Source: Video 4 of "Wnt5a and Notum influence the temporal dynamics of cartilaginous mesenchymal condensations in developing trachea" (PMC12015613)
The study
The authors use mouse mutants and cultured explants to test how Wnt5a, a non-canonical Wnt ligand, and Notum, an enzyme that inactivates Wnt ligands, act in the tracheal mesenchyme that forms the cartilage rings.

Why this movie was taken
It is one of four explant movies (vehicle, Notum inhibitor, CamK inhibitor KN93, JNK inhibitor). By the order in the text this one is JNK inhibitor II (8 µM), which blocks the PCP/JNK branch of non-canonical Wnt signalling; no label in the frames confirms this. Larynx-trachea-lung tissue from an E12.5 Sox9KIeGFP embryo was grown at an air-liquid interface. Green is Sox9-GFP, reported in tracheal chondroblasts and distal lung epithelium. Single panel, widefield EVOS M7000. The methods say time-lapses were recorded overnight between 24 and 42 h of culture; no clock, frame interval or scale bar is visible in the frames supplied. The last frame carries an added arrow and asterisk; the asterisk is in the lung.

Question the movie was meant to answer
How does the Sox9-GFP pattern in the explant behave over time in culture with the JNK inhibitor?

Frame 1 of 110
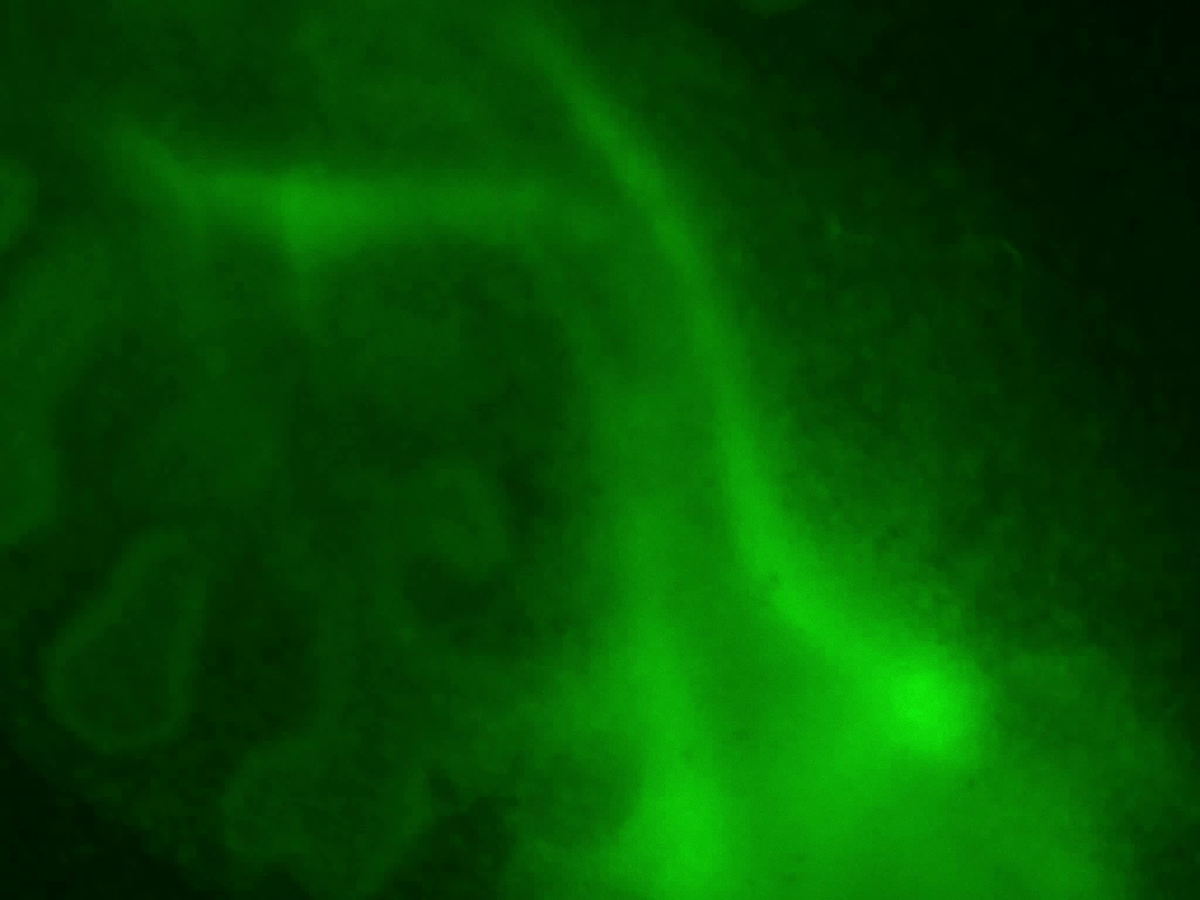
The tracheal mesenchyme is laying down the cell population that will become cartilage, and in this explant it still looks like a nearly continuous field rather than a series of rings. In the normal mouse, Sox9 reporter signal is uniform along the trachea at E12.5, becomes periodic by E13.5 and more strongly so at E14.5 (PMC7642454); the segments later mature into C-shaped rings that keep the airway open. Wnt ligands from the epithelium help pattern this mesenchyme. Wnt5a can signal through PCP/JNK, which in other tissues controls cell polarity and movement, and Notum limits Wnt activity. This explant is probably in JNK inhibitor II, so the movie asks whether, and when, chondroblasts condense and whether lung tips still grow with that branch blocked.

Sox9-GFP marks two bands that flank the trachea and then part at the lung end, probably each following one main bronchus. Toward the larynx they broaden into strong signal, where the brightest focus is probably a laryngeal cartilage primordium. Along the tracheal shaft the bands are smooth. Beside the bronchial junction both already vary faintly in brightness, by under a tenth, which could be the first crowding of chondroblasts or uneven tissue depth. In the lung, rounded epithelial buds show only faint outlines.

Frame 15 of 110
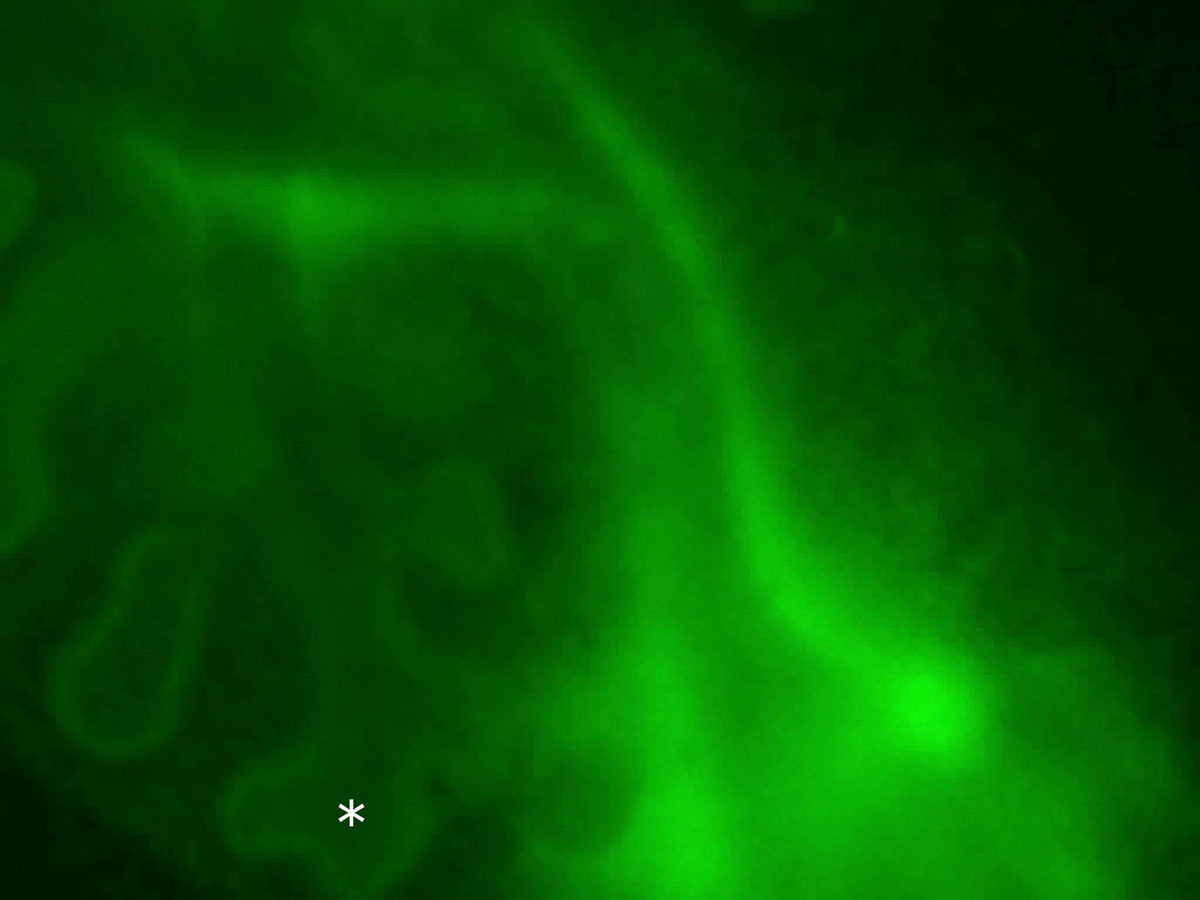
The lung epithelium is remodelling while the tracheal chondroblast field holds its pattern. The bud marked by the authors' asterisk has gone from a rounded outline to a lobed one, with a shallow indentation between two bulges, which fits the start of tip branching. A neighbouring elongated bud now has a narrower stalk behind its rounded tip, and its Sox9-GFP outline is slightly crisper. In normal lungs, mesenchymal FGF10 drives tip outgrowth, while shape changes and tension in the epithelium and surrounding mesenchyme form clefts and stalks. If the JNK inhibitor is present and active, it has not stopped this reshaping, though a small change in focus or tilt could contribute to the sharper outlines.

The Sox9-GFP bands along the tracheal shaft remain smooth, and the probable laryngeal primordium is still the brightest site. At the junction, however, the inner band is no longer quite even: a small knot of chondroblasts stands slightly apart between the bronchial band and the trachea, and the long outer band carries a few faint swellings. These differ from the tissue between them by only a few percent, so they are at most an early sign of condensation.

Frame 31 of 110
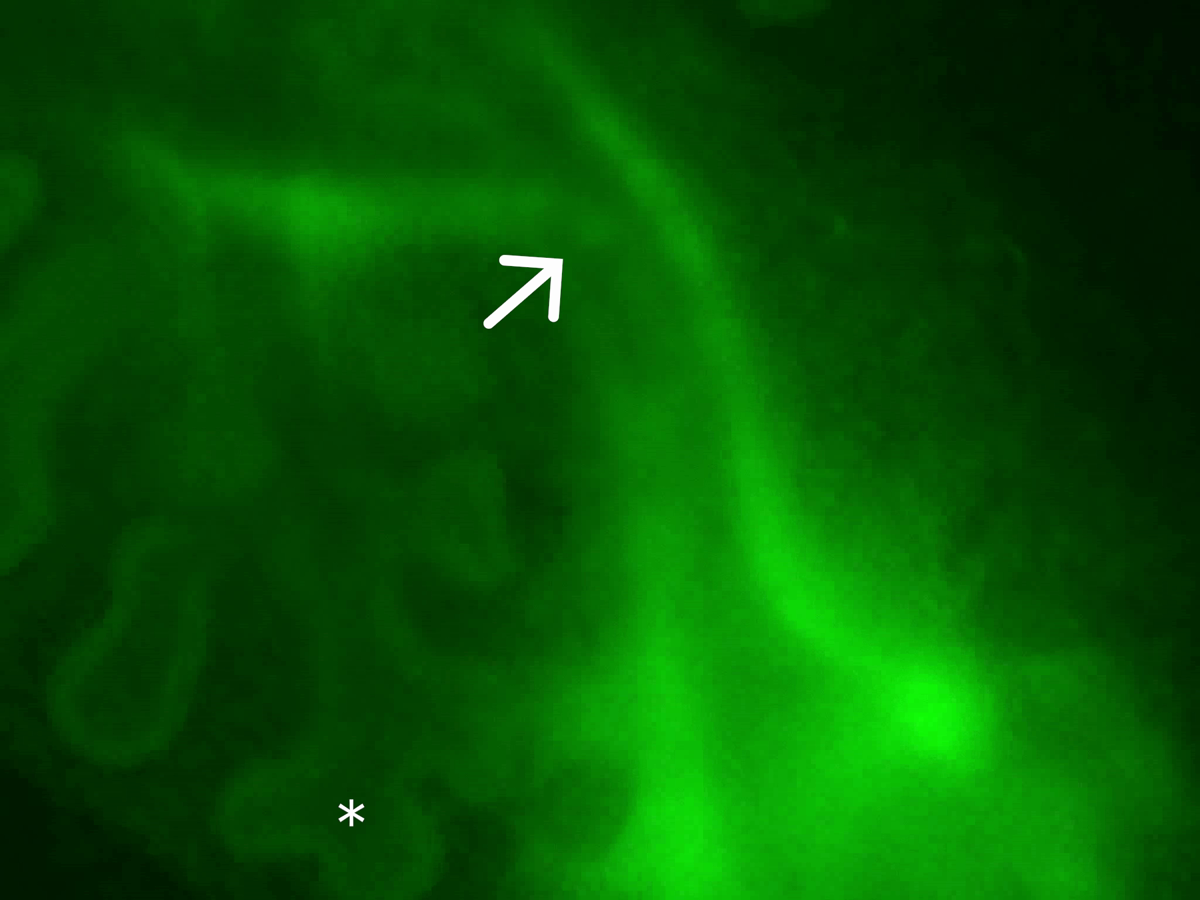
The chondroblasts beside the bronchial junction are probably beginning to condense, while those along the tracheal shaft keep a smooth stripe. The authors' arrow has now appeared and points at a small knot of Sox9-GFP where the inner band bends from the bronchus into the trachea; a second, weaker knot lies next to it on the bronchial side. The long band opposite carries several faint swellings in the same region. Contrast is still low, about a tenth between knot and gap, and the band between knots stays lit, so these are local crowding of Sox9-positive cells rather than separated cartilage segments. The movie legend calls this early condensation. If JNK is inhibited, its loss has not prevented chondroblasts from gathering.

In the lung, the cleft beside the asterisk has deepened and the lobe on the side of the elongated bud has become rounder, which fits continued tip splitting. The elongated bud keeps its narrow stalk and rounded tip. Epithelial shaping and the first cartilage patterning are therefore proceeding together, although the knots are far subtler than the bud changes.

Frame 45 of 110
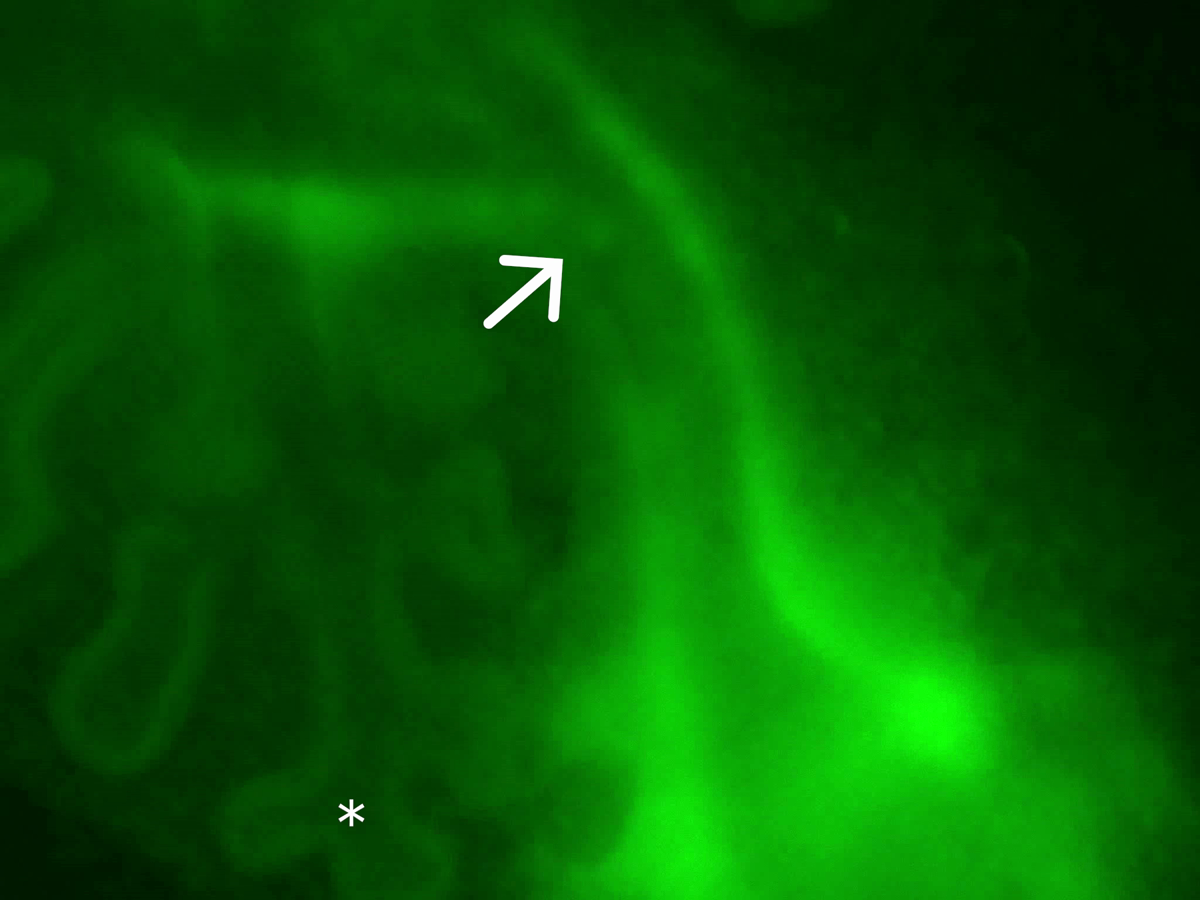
The Sox9-positive mesenchyme is strengthening its domains and, beside the bronchial junction, breaking up into beads. The inner band by the arrow now shows three knots in a row, the one furthest along the bronchus having become distinct over this stretch. The knots keep their order and spacing as the tissue shifts slightly, so they belong to the tissue and are not fixed shading. This fits chondroblasts gathering into condensations, by movement, local proliferation or stronger Sox9 expression; the reporter cannot separate these. Along the tracheal shaft both bands remain smooth. The probable laryngeal primordium grows brighter and broader, through more Sox9-expressing cells, closer packing or build-up of long-lived GFP.

In the lung, the two lobes beside the asterisk are more clearly separated, with a stalk wall now traceable above them, so this tip is dividing into two daughters. The neighbouring elongated bud changes length little but shows a clearer double outline, probably its epithelial wall around a lumen. If JNK is inhibited, both branching and chondroblast gathering continue.

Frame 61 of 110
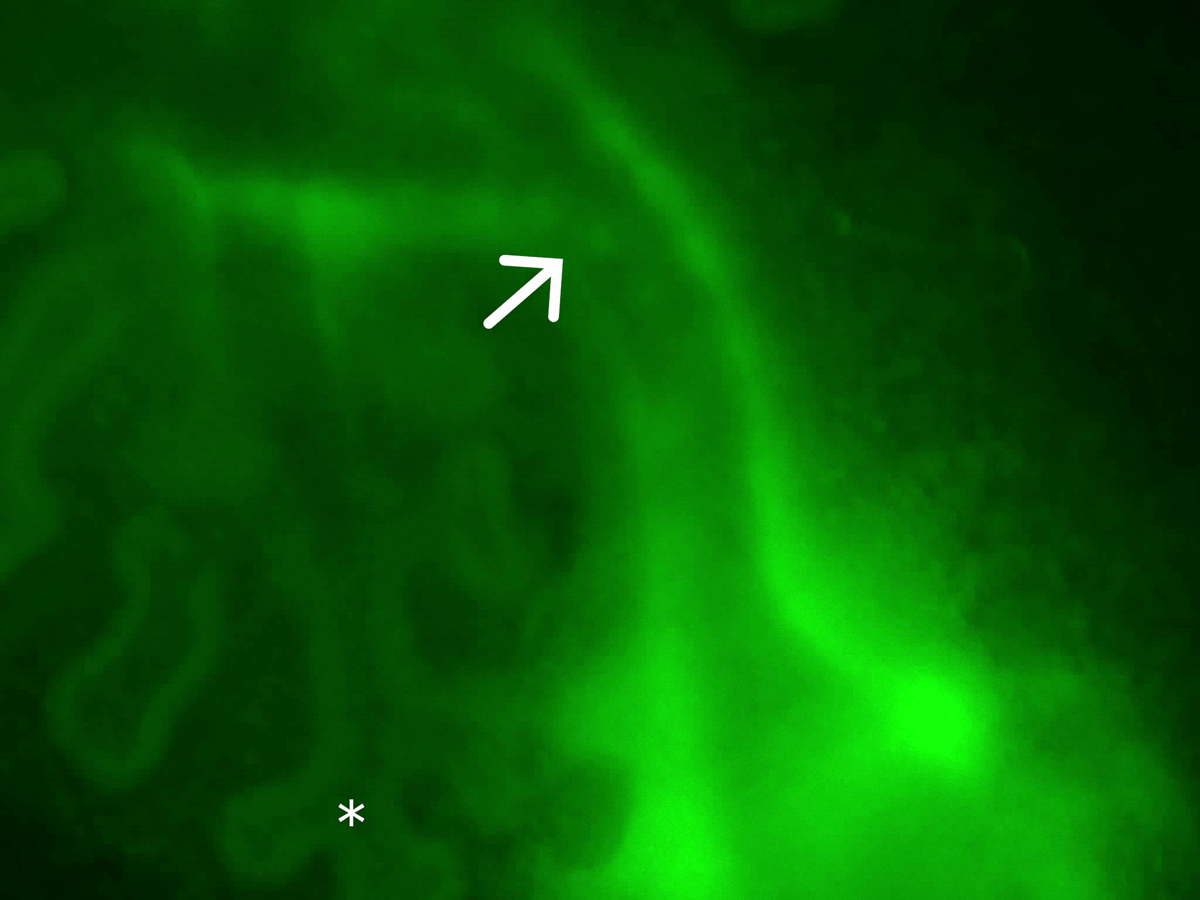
The chondroblasts beside the bronchial junction are sharpening into a spaced row of condensations, while the lung epithelium goes on changing shape. The inner band by the arrow holds three knots set roughly two band-widths apart, and a fourth is becoming visible where this band turns down along the trachea. The long band opposite is also beaded, with brighter stretches separated by dimmer ones. Knot-to-gap contrast has risen by nearly half since the start while the bands' apparent width barely changed, so better focus alone does not explain it. The gaps still carry Sox9-GFP, as expected if cells are crowding locally within a continuous stripe. The tracheal shaft remains smooth.

The probable laryngeal primordium enlarges its area of strongest Sox9-GFP; its centre is now saturated, so part of that spread may be glow.

In the lung, the tip beside the asterisk has become two daughters with an open cleft between them. The elongated bud, smooth-walled before, gains a shoulder on one side of its tip and a waist behind it, with wavier walls. This could be a tip widening ahead of branching, although partial lumen collapse or contraction of the wall would look similar.

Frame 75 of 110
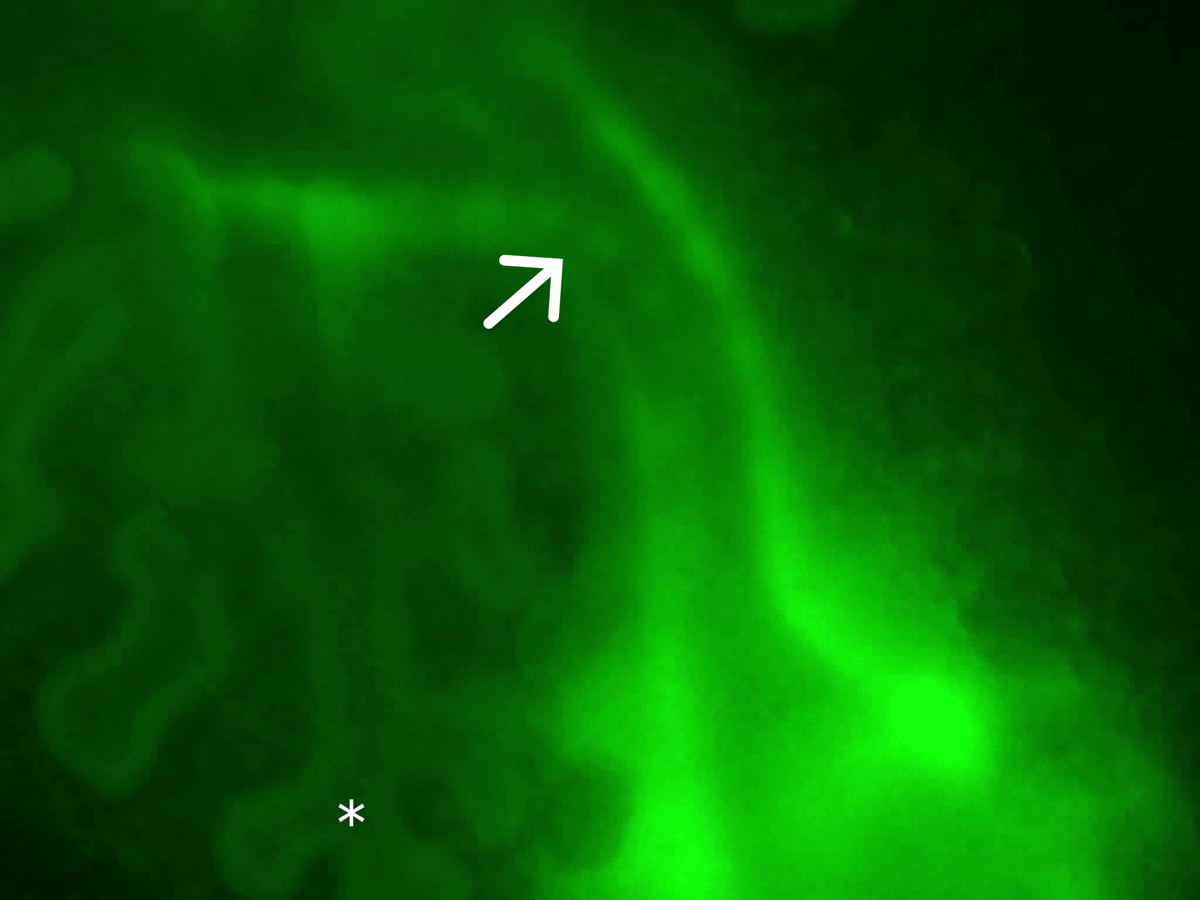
The condensations beside the bronchial junction keep gaining contrast, and the lung bud keeps widening at its tip. On the inner band by the arrow the knots are more sharply set off from the dimmer tissue between them, and the newest one, on the tracheal side, is easier to see. The long band opposite shows the same slow deepening of its dim gaps. Because the same knots persist and strengthen from step to step, this is a developing pattern rather than chance mottling. Both bands stay smooth along the tracheal shaft, where tissue thickness and glow from the laryngeal region could also hide detail. The probable laryngeal primordium spreads its strongest Sox9-GFP further, consistent with continued chondroblast accumulation or GFP build-up, though saturation exaggerates its size.

The elongated bud's end is now broader and more squared, bulging outward on one side, and the wall opposite its waist bows outward too. The tip expands around an open lumen, so collapse of the whole bud looks less likely than widening before a split, although no cleft has formed. The tip beside the asterisk remains divided, its two daughters separated by a clear cleft.

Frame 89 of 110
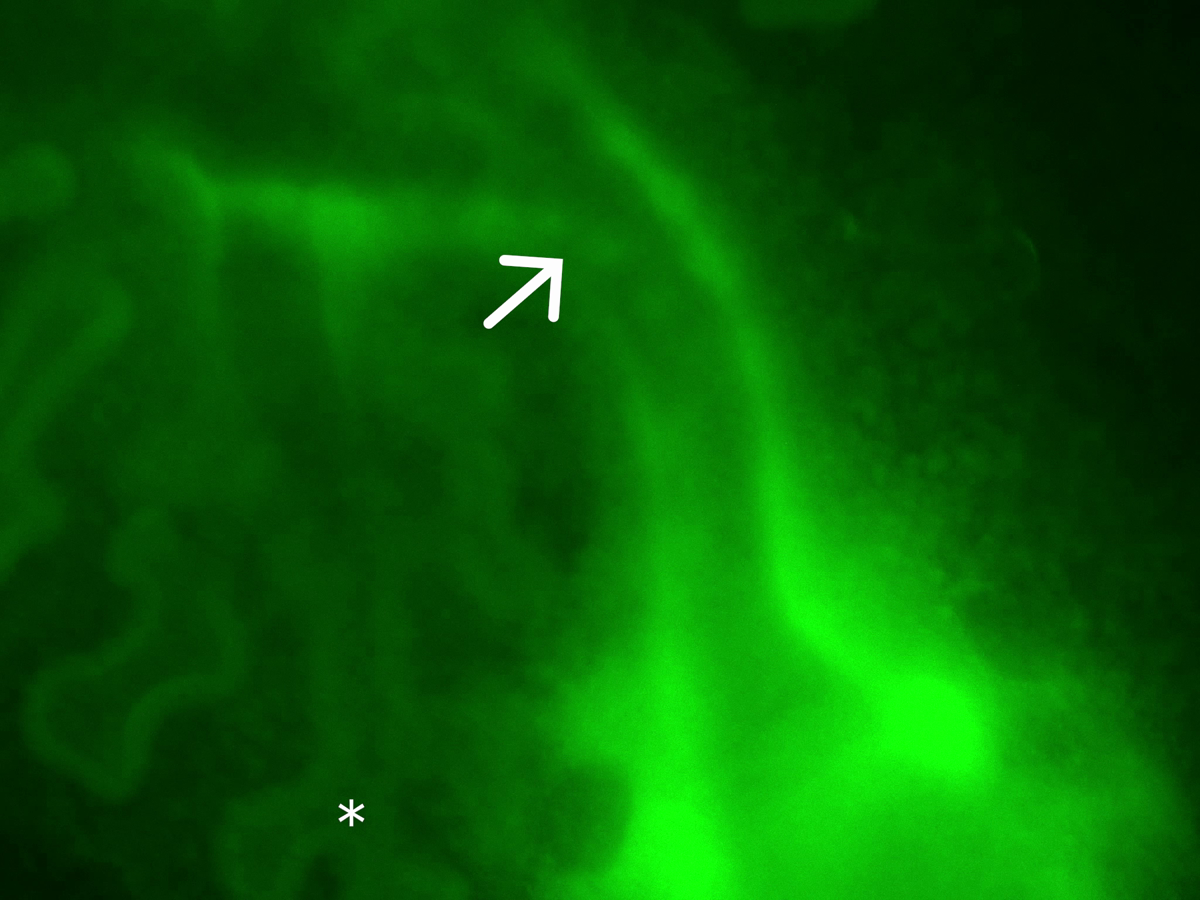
The chondroblasts beside the bronchial junction now form a clear row of condensations, while the lung epithelium folds its bud into a more complex shape. Four knots follow the inner band from the bronchus past the arrow into the trachea, at fairly regular spacing, and the long band opposite is divided into elongated bright segments by dimmer gaps. The knots at the bronchial side strengthened most over this stretch. Sharper surrounding texture may help a little, but the knots occupy the sites marked out earlier. The gaps are not empty of Sox9-GFP, and no such beads are resolved along the tracheal shaft, so this is early, regional segmentation rather than finished rings. The probable laryngeal primordium also broadens further, by about a quarter in its brightest area, some of it glow.

The elongated bud's tip now flares, with one corner pushed outward and its end flattened. Further back, the opposite wall bulges and then curves sharply inward toward the tip, making a bent, boot-like outline around an open lumen. These changes build progressively, which supports active reshaping and probably early branching, driven by uneven growth or wall tension. No cleft divides this tip yet, so buckling in a confined space also remains possible.

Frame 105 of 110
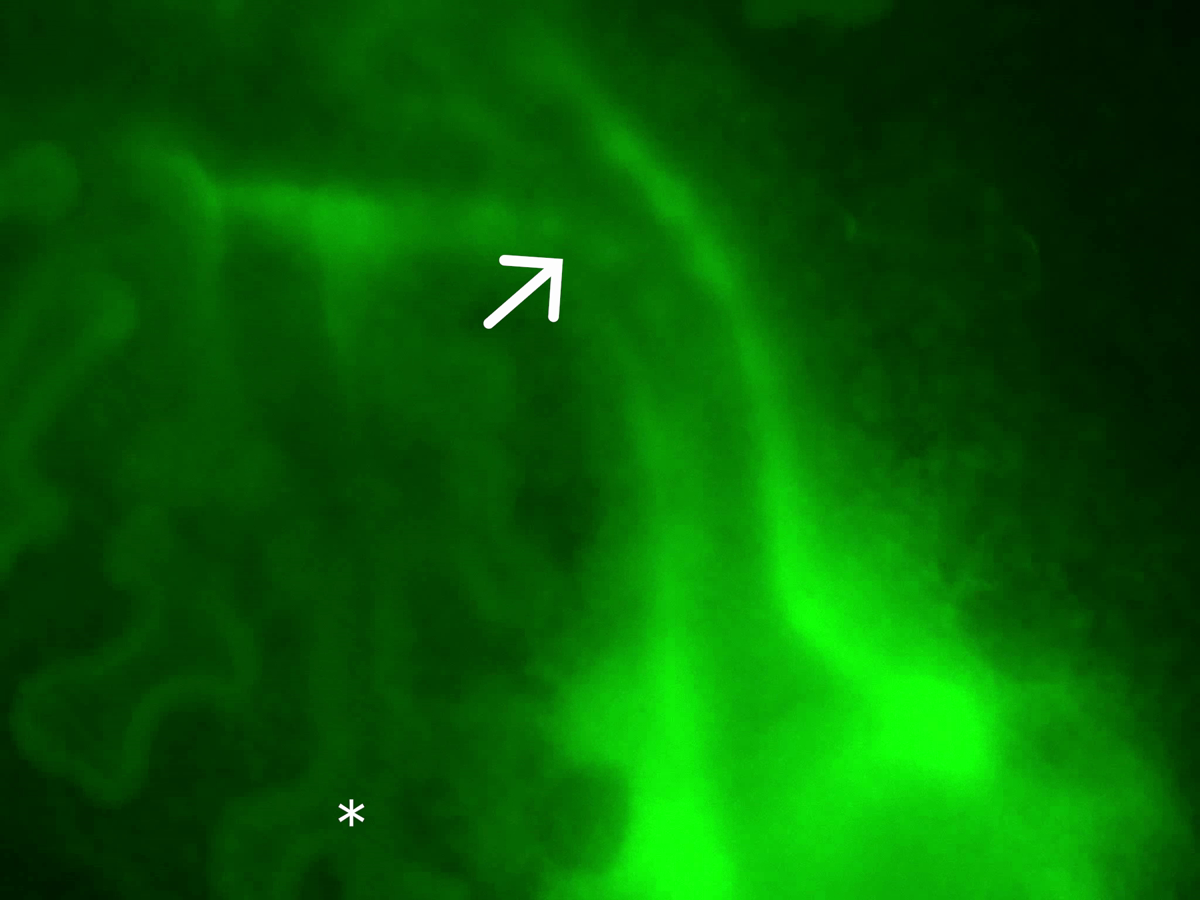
The condensations at the bronchial junction hold their row and gain slightly in contrast, while the lung epithelium keeps reshaping around the boot-shaped bud. The knots near the arrow stay at the same spacing, and the bright segments of the long band opposite are a little better separated. Chondroblasts have therefore stabilised a periodic pattern here, still linked by weaker Sox9-GFP. Sox9-GFP strengthens where the tracheal band bends toward the probable laryngeal primordium, which itself enlarges only a little. The tracheal shaft remains unsegmented at this resolution, so patterning is further advanced at the junction than above it.

The outer corner of the boot-shaped bud pushes further into the surrounding mesenchyme, and the bowed wall behind the tip bulges outward by a similar distance on the opposite side. The other tip corner stays almost still. Growth is therefore uneven around the bud, with two separate places moving outward, which favours local outgrowth over whole-explant drift. A faint dip between the two tip corners could be the start of a cleft, but this bud has not completed a branch. If JNK is inhibited, chondroblasts have still condensed and the epithelium has still branched.

